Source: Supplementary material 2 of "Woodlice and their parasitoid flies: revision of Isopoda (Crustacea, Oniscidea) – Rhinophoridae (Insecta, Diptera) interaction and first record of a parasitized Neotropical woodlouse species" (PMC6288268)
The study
The authors review what is known of the interaction between terrestrial isopods (woodlice) and flies of the family Rhinophoridae, whose larvae develop inside woodlice. They also examine infected individuals of the woodlouse Balloniscus glaber, collected at Morro Santana, Porto Alegre, southern Brazil, and discovered in laboratory culture. Hosts were dissected and photographed, and the larvae were preserved.

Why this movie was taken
It accompanies the description of the infected hosts. It is a colour recording at visibly magnified scale, with no fluorescent marker or stain mentioned; colours appear to be natural. Printed titles identify the views: an early one reads "Rhinophoridae larva inside the isopod Balloniscus glaber", and a late one, in a round field of view, reads "Rhinophoridae larva from Balloniscus glaber". Where the view changes, and whether there are other views, is not stated. Which individual or larval form is shown, the frame interval, playback speed and scale are not given.

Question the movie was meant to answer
What does the larva look like in and out of the host, where does it lie, and does it move?

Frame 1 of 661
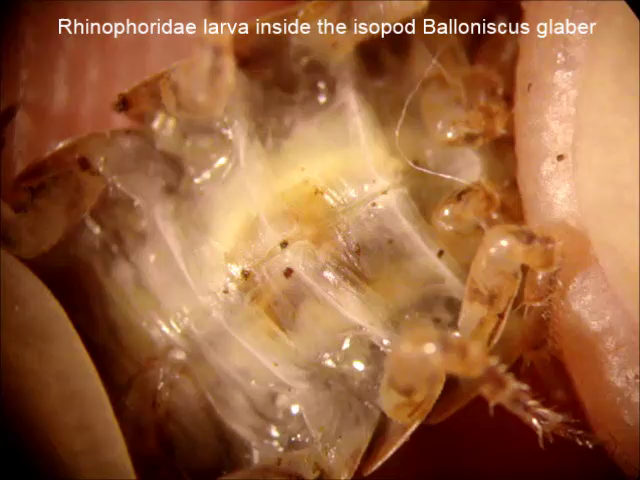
The system is one animal living inside another: a rhinophorid fly larva within the woodlouse *Balloniscus glaber*. The host appears to be held between fingertips with its underside exposed, its jointed legs flanking a row of thin sternal plates. This ventral cuticle is pale and translucent, unlike the heavily armoured back, so it acts as a window into the haemocoel, the blood-filled cavity around gut, digestive glands and gonads.

In other rhinophorids, a tiny first-stage larva enters through soft membrane between plates, takes haemolymph first and solid organs later, then pupates inside the emptied exoskeleton. The movie asks where the larva lies here, what it looks like and whether it moves.

At this moment, a cream-yellow mass spans several segments beneath the sternites, with a browner central patch. Given the title, it is probably the larva or part of it, which would make it large relative to its host and perhaps late in feeding. No mouth hooks, spiracles or clear larval outline are visible, so host digestive gland, fat or ovary could contribute to the yellow. The host's body wall looks largely intact here. One frame cannot show whether either animal is alive; independent movement beneath stationary plates would best identify the larva.

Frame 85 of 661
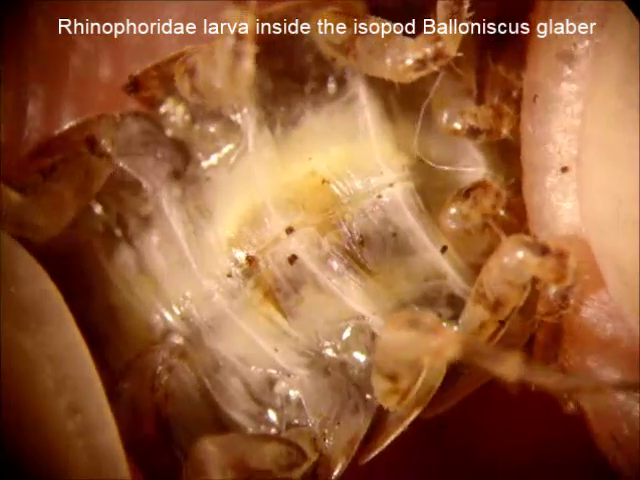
The host is alive: its walking legs flex, sweep across the belly and reach out again, each to its own timing. One leg swings in over the sternites and withdraws. Another, after staying bent for most of the interval, swings clear of its neighbour and then re-extends. Such uncoordinated strokes are probably a struggle against being held, and they show that at least some leg muscles and their motor supply from the ventral nerve cord still work. In other parasitoids, larvae often spare vital tissues until late; that may be happening here, though leg movement alone does not reveal what has been eaten.

The cream-yellow mass stays beneath the same segments and keeps its curved upper margin. Its small changes in tone and sharpness come and go with focus and the host's movement, so they do not establish larval crawling or feeding. A quiet larva remains likely, but host tissue is not excluded.

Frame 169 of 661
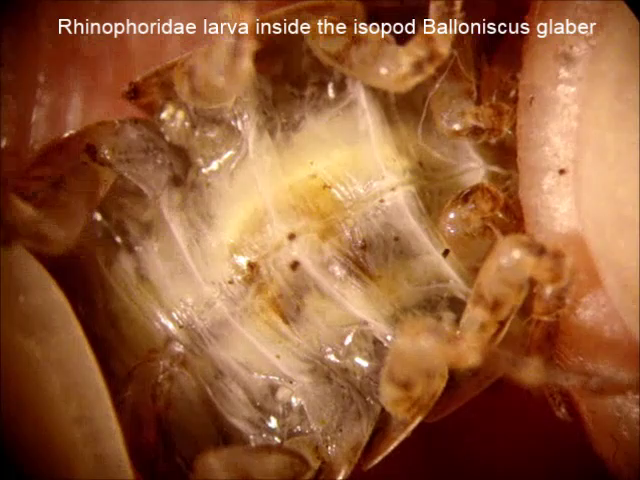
Something beneath the sternites now moves while the host lies quiet. Below the paired dark spots on the cuticle, an amber wedge beneath the sternites broadens and darkens to about frame 121, shrinks and pales by about 153, then darkens again by about 169. As it shrinks, a small dark dot becomes clear beside it. The spots themselves keep their spacing and the pale tissue nearby changes far less; blur alone would hardly alter the wedge's tone. Larval body-wall contraction, or contents sliding within the larval gut, is likely. Contractions of the host's own gut or digestive glands would look the same, because no mouth hooks or spiracles identify the mover. The larger cream-yellow mass keeps its curved margin, so this is shifting in place rather than crawling.

The host's legs hold nearly fixed postures for most of the interval. Late on, one flank leg folds inward at its outer joints and starts to swing back, while its base stays beside the same sternite. Handled *Balloniscus glaber* can fall immobile for seconds to minutes (PMC3335412), so the pause may be a partial form of that defence or a lull in resisting the grip; the stroke shows it was not death or paralysis.

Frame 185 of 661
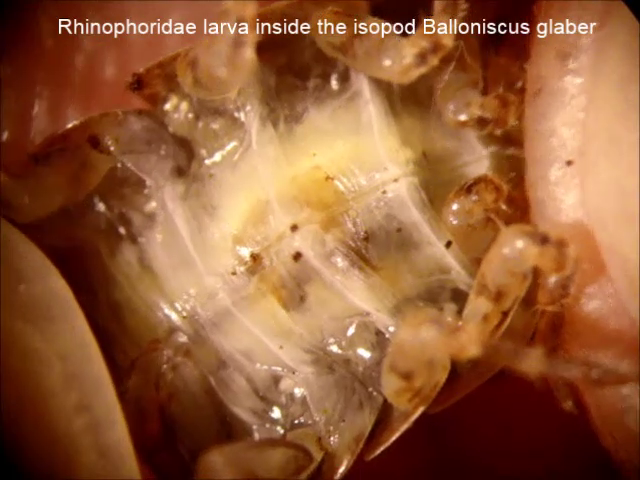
The host's limited resistance continues. The flank leg that folded inward just before makes its return stroke, lifting its outer segments away from the holding fingertip, quickly at first and then more slowly, while its base stays beside the same sternite. Most other legs keep their postures, so only part of the limb musculature is active.

Beneath the sternites, the amber wedge reverses again. It is dark at the start, then pales and shrinks through the second half of the interval, and the small dark dot beside it stands out, while the cuticular spots keep their places. A slight softening of focus accompanies the change but is too weak to pale the wedge this much. With the earlier broadening and shrinking, this looks like repeated movement of material inside the body, probably larval contraction or shifting gut contents; host gut or digestive-gland contractions remain possible. The curved margin of the cream-yellow mass stays beneath the same segments, so the mover is not travelling.

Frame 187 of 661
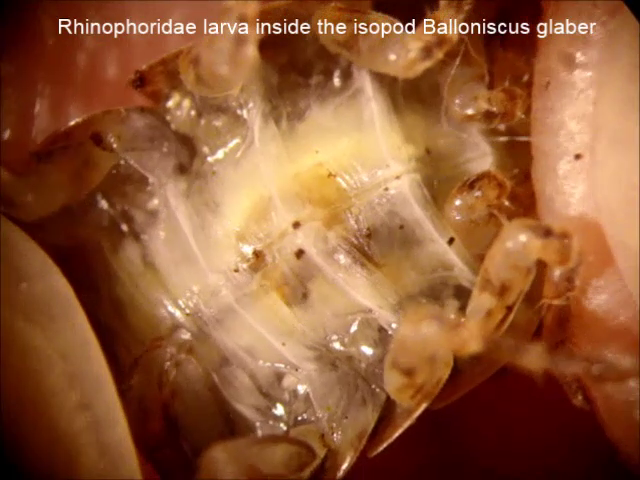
Neither animal makes a clear independent movement over these two frames. The host's flank legs keep the same joint angles, so the return stroke described earlier has paused or ended. The sternal ridges, the legs and the cream-yellow mass all drift slightly together. The holding fingertip moves a little farther than they do, so the host is probably being carried passively by the hand rather than flexing its trunk. A fine strand between its flank and the fingertip looks sharper; it could be a bristle or a thread of fluid, and it gives no evidence of larval activity.

The mass stays beneath the same segments with its curved margin and amber patch in place relative to the ridges. If this is the larva, it moves only with its host here. So short a pause is compatible with a living, resting larva and cannot tell us whether it is feeding.

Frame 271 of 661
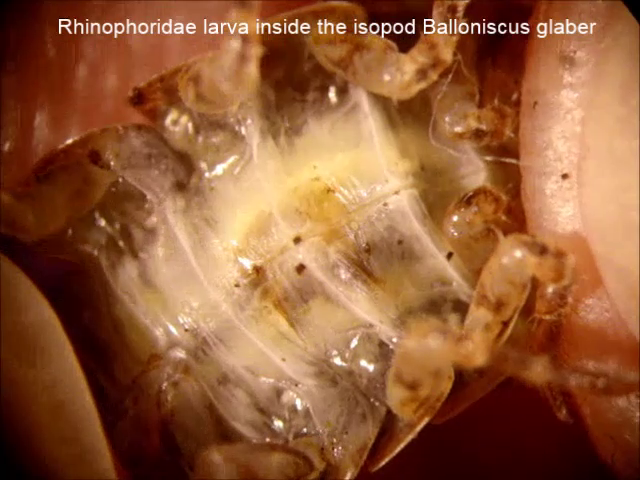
Material inside the woodlouse keeps shifting back and forth while its legs are still. The amber wedge, pale at first, darkens and sharpens between about frames 205 and 235, then pales again by about 250, while the cuticular spots keep their places. Afterwards the main amber patch across the midline begins to darken and broaden. These changes happen mostly before the host stirs, so its struggling does not drive them. Larval contractions or moving gut contents are likely, with host gut or digestive-gland contractions still possible. The outer curved margin does not travel.

The host then makes one quick effort, between about frames 253 and 267. The flank leg that stirred earlier folds inward, its jointed outer segments curling over the edge of the sternites, and swings back out. A second limb farther along the trunk shifts in the same burst, while the legs on the opposite flank barely change their joint angles. Flexors and then extensors were therefore recruited in a small group of limbs, which again fits intermittent resistance to the grip. The sternites beside the folding leg shift with it and briefly expose a yellow-green strip, which could be host digestive gland or larval tissue.

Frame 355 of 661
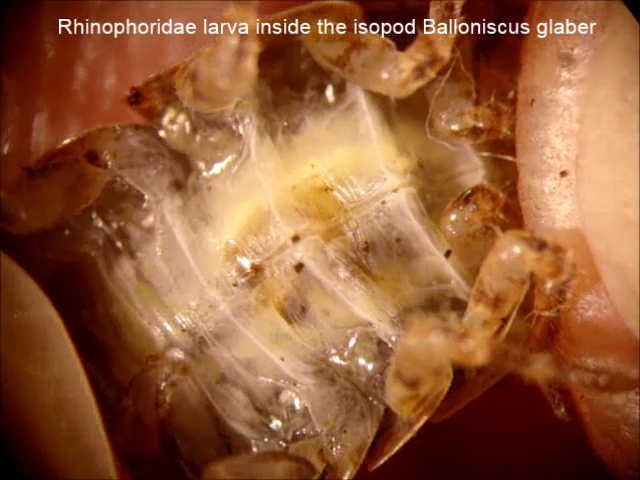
The internal movement continues under a still body wall, but its pattern changes. The flank legs hold their joint angles and the sternites keep their spacing, so the host is not struggling. The amber material within the cream-yellow mass, compact at first, comes to extend along the inner side of the curved margin, its darkest part growing about one and a half times. Across the midline, the narrow amber wedge gives way to a shorter streak with a darker brown patch beside it. The spread is not steady: it strengthens, weakens and returns while the dark specks on the overlying cuticle keep their places.

Focus can alter sharpness, but the patch does not follow it. The wedge's swings are smaller than before while the main patch stays broad, as if contents had moved from one place to the other, though that link is a guess. Larval body-wall contractions, or movement of dark contents within the larval gut, are likely. Contractions of host gut or digestive glands, or haemolymph flow, could also do it, since no mouthparts or spiracles identify the mover. The outer margin barely travels, so this is shifting in place rather than crawling.

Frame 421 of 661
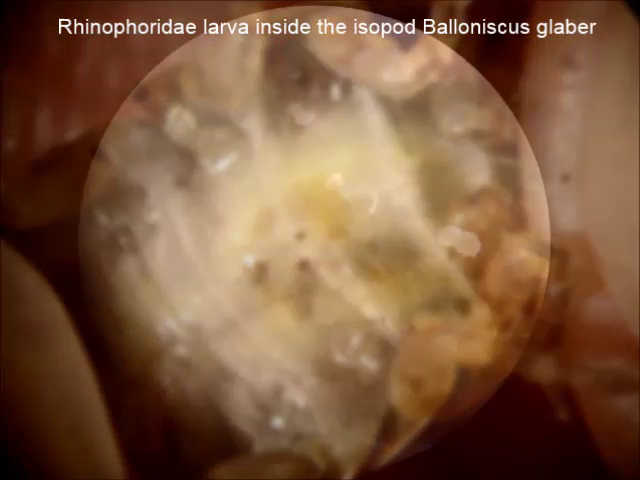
The host stays quiet, with its flank legs bent at the same angles and its sternites evenly spaced, while the material beneath keeps shifting on a small scale. Across the midline from the main amber patch, the amber beside the dark spot narrows, then broadens again, although the cuticular specks above barely move relative to the ridges. This modest, reversible change fits weak larval contractions or sloshing gut contents and mildly supports the earlier reading of internal movement. Host gut peristalsis remains possible, and the curved margin shows no crawling.

At the end, a round field is blended over the host as one view dissolves into another, so the apparent paling of its tissues is not physiological. A small lobed pale body and a thin curved strand appear only in this blend. They probably belong to the incoming view, perhaps larval or host material, and are not evidence that a larva has broken out through the sternites.

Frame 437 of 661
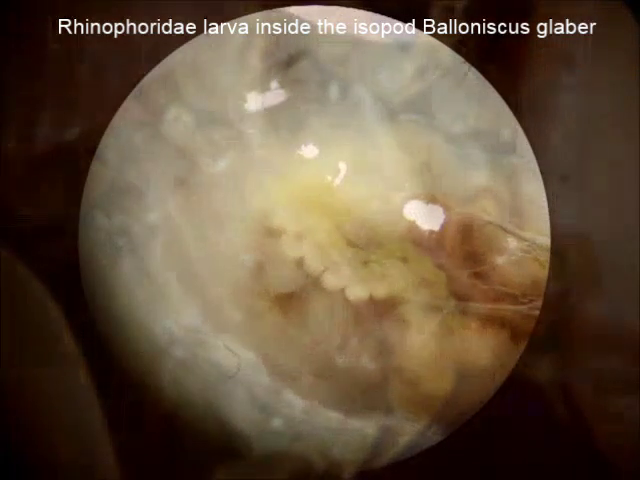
No change in either animal can be read across this interval, because the dissolve replaces the held host with a closer, wet and glossy preparation. The loss of the sternites and legs is therefore an edit, not tissue breakdown or larval emergence. The lobed pale body and curved strand noted earlier now look like glare on moist tissue, so they should not count as anatomy.

The incoming tissue includes a yellow, scalloped row of rounded lobes beside brown material crossed by fine strands, all within a pale translucent surround. The lobes could be larval fat body or folds of the larval body wall, but host digestive gland or ovary could also look beaded. The strands may be muscle, connective tissue or tracheae. No mouth hooks or spiracles settle which animal they belong to.

The lobes and glare drift together as they come into view, so this is probably a shift of the whole preparation or the camera rather than larval crawling or peristalsis.

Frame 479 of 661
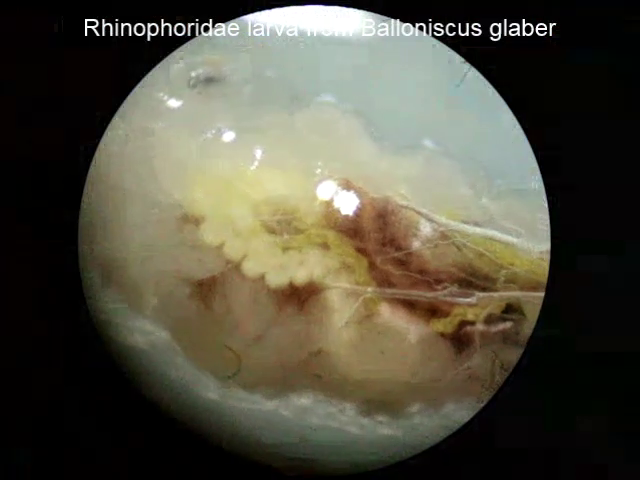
The larva's breathing system now becomes readable. Two silvery trunks run nearly parallel along the reddish-brown organ, sending fine branches over it. These are probably tracheae, air-filled and so bright, delivering oxygen directly to the larva's tissues. Woodlice that breathe air do so through structures in the abdominal limbs (PMC11264735), so the fine strands whose owner I left open are most likely larval. The new title also says this is the larva out of its host.

The brown organ is probably gut. The yellow scalloped lobes may be fat body, where larvae store reserves, or beaded Malpighian tubules, which excrete waste.

Most structures slide together, which handling could explain. Once the dissolve ends, a dark speck near the translucent end comes slightly closer to the lobes. It is too blurred to tell mouthparts from debris. A pinkish sheen beneath the lower trunk also changes shape, as a wet surface does when its angle to the light changes. Slight rolling of the preparation explains both; a body-wall contraction remains possible, but no peristaltic wave or crawling appears.

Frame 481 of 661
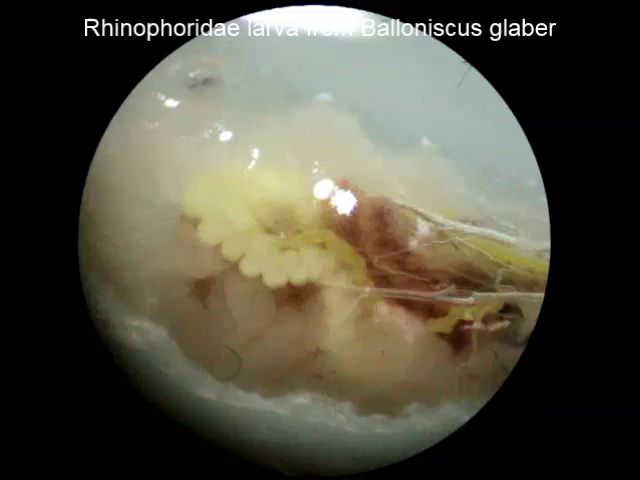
The larva makes no clear movement over these two frames. Its organs keep their arrangement: the paired trunks still run along the reddish-brown organ, probably gut, and the pinkish sheen beneath the lower trunk keeps its shape. The slight offset of the lobes is too small to call a contraction. A pause this short fits a living larva at rest, but equally fits passive tissue.

The lobes' rounded outlines and the trunks' main branches persist as the picture is redrawn more cleanly, so they are probably real anatomy. Some of the faintest strands over the pale tissue fade at the same moment and should not be counted as tracheae. The scalloped lobes appear to lead into a narrower yellow band beside the brown organ, and another crinkled yellow strand lies under the lower trunk. That modestly favours beaded Malpighian tubules over fat body, although no junction with the gut is visible.

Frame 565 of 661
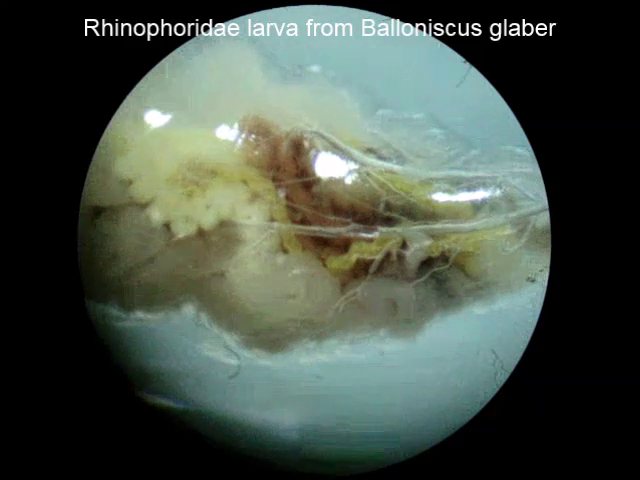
The larva gives no clear sign of moving itself here. Its trunks, brown organ and lobes slide together in steps, with a near-complete pause midway, and the spacing between the lobes and a branch point on the lower trunk stays within about 4%. Handling or a stage shift explains this better than crawling. The dark speck at the translucent end draws a little nearer the lobes before it leaves view, and the sheen beneath the trunk shifts and fades, which fits slight rolling.

The shift exposes more of the breathing system. The two trunks converge where the body narrows, and the lower one sends branching tubes into the pale, rounded tissue beneath. That tissue is probably fat body, a metabolically busy reserve organ that would need such an oxygen supply. The yellow strands run on beside the trunks, which further favours Malpighian tubules.

Near the crinkled yellow strand, the pale tissue comes to hide some of the dark brown pocket; rolling or pressure is likelier than peristalsis.

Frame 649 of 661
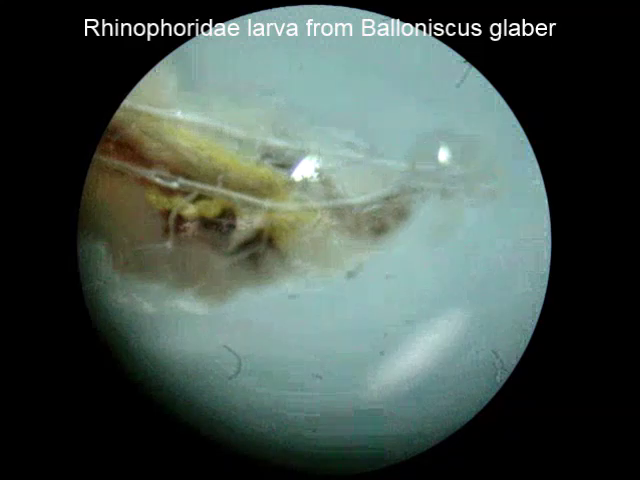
The larva's breathing tubes can now be followed into its narrow end. Both trunks draw together there, above brown mottled material that may be hindgut contents, and continue faintly beneath and past a clear rounded bead. The bead throws its own bright highlights, so it is probably a droplet or bubble lying on the end rather than the body's tip, and it hides any tracheal opening. In a blow fly, paired trunks with side branches extend from the posterior end and taper forward (PMC5319339), so this is probably the rear. The absence of dark mouth hooks agrees, but no spiracles are visible. The yellow strands tapering toward this end still fit Malpighian tubules.

The animal mostly slides as a unit, and the bead stays within roughly a tenth of its distance from a pale tracheal junction near the yellow strand, which argues against crawling. Midway, though, between about frames 603 and 625, the body turns by several degrees. The brown organ looks narrower and more slanted, the lower trunk bows, and a straight side branch curls into a hook as a darker pocket opens behind it. Structures at different depths shift past one another, as they would if the larva rolled or was pressed. A contraction remains possible, so independent movement outside the host is unproven.

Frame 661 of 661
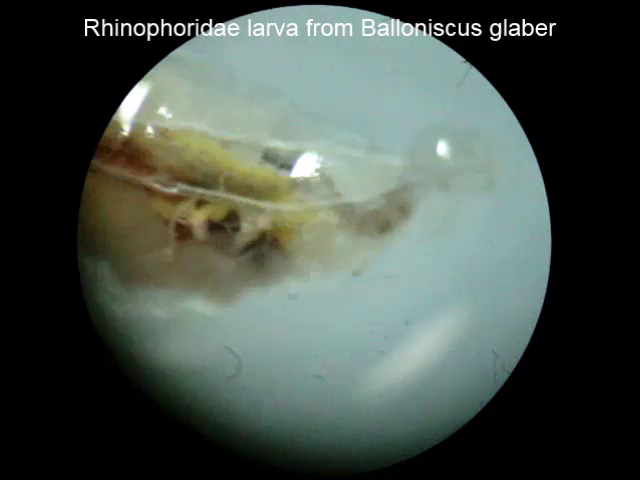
The larva pivots slightly as a unit. The wider part sinks a little while the narrow end rises by a similar amount, a turn of about two and a half degrees around its middle, and the trunks, yellow strand, pocket and hooked tracheal branch keep their relative places. No part of the body bends or shortens against the rest, so this is not a visible contraction of body-wall muscle. A wet highlight spreads over the wider part as the surface changes angle, and the yellow strand tilts less steeply because the whole animal has turned.

Handling, a stage shift or movement of the fluid around the larva would produce such a rigid pivot. A push from the part of the larva out of view cannot be excluded, but no peristaltic wave or crawling follows. Fine branches fade only as the image softens at the end, so they are not collapsing.

The movie ends with the larva's internal anatomy clearer than its behaviour: tracheal trunks flank a probable gut, but independent movement outside the host remains unproven.

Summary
A rhinophorid larva lives in the woodlouse's haemocoel, feeding on a host that must stay alive long enough to support it. From frame 1, a cream-yellow mass with an amber-brown centre, probably the larva, spans several segments beneath the translucent sternites. The host is alive: its legs sweep and re-extend by frame 85, and brief efforts by one or two limbs recur near frames 161–181 and 253–267, so at least some motor nerves and muscles still work. Between frames 85 and 271, an amber wedge beneath stationary cuticle repeatedly darkens and pales, mostly while the legs are quiet. Between 271 and 355 the main amber patch spreads, with smaller reversible shifts up to about frame 405. Larval contraction or moving gut contents are likely, but contractions of host gut or digestive glands are possible.

A dissolve around frames 409–450 replaces the host with an extracted larva. Paired tracheal trunks flank a probable gut, with lobed yellow organs and pale probable fat body nearby (frames 479–565). The trunks converge on a narrow, probably rear, end by frame 649, where a droplet or bubble hides any opening. The body appears to roll near frames 603–625 and pivots rigidly by about two and a half degrees at the end, as handling would do.

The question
The movie answers this partly. Appearance outside the host is clearest: frames 479–661 show a soft, translucent larva with paired tracheae, a brown probable gut and yellow lobes, though never the whole body, mouth hooks or spiracles. Inside the host, frames 1–355 place a mass beneath the mid-body sternites, probably in the haemocoel, but no larval outline separates it from host organs and its depth is unknown. Something certainly moves inside the host, most strongly between frames 85 and 250, where the amber wedge changes while host landmarks stay still; that it is the larva is probable, not shown. It shifts in place and does not crawl. Outside, sliding, rolling and pivoting (frames 481–661) fit handling, so self-driven movement is not shown.

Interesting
1. The host moves individual legs despite a probably large parasite (frames 85–271). The larva may spare the nerve cord and leg muscles until late. Leg function is certain; sparing is a guess. The long pauses may be the immobility that handled *Balloniscus glaber* can show (PMC3335412). Serial sections or micro-CT across infection stages, with walking and immobility tests against uninfected animals, would test it.

2. The larva has bright, apparently gas-filled tracheal trunks with branches over the gut and pale tissue (frames 479–649). It may draw air through a link to the host's surface, as a tachinid larva does through a funnel piercing its host's epidermis (PMC10380580), or gas may diffuse in from haemolymph. The tracheae are fairly certain; the oxygen source is unknown. Micro-CT of intact hosts could locate the spiracles, and oxygen microsensors could measure supply.

3. The internal shifts reverse several times at uneven intervals (frames 85–271). They may be larval contractions or gut movements, or the host's own gut or digestive glands at work. Movement is fairly certain; its owner is not. Filming uninfected hosts under the same plates, then dissecting filmed ones, would tell them apart.

4. The yellow lobes seem to lead into narrow strands beside the gut (frames 481–649). Enlarged, beaded Malpighian tubules could store waste inside a closed host. Confidence is moderate, because no gut junction is visible and fat body remains possible. Dissection to the junction, lipid staining and uric acid assays would distinguish them.

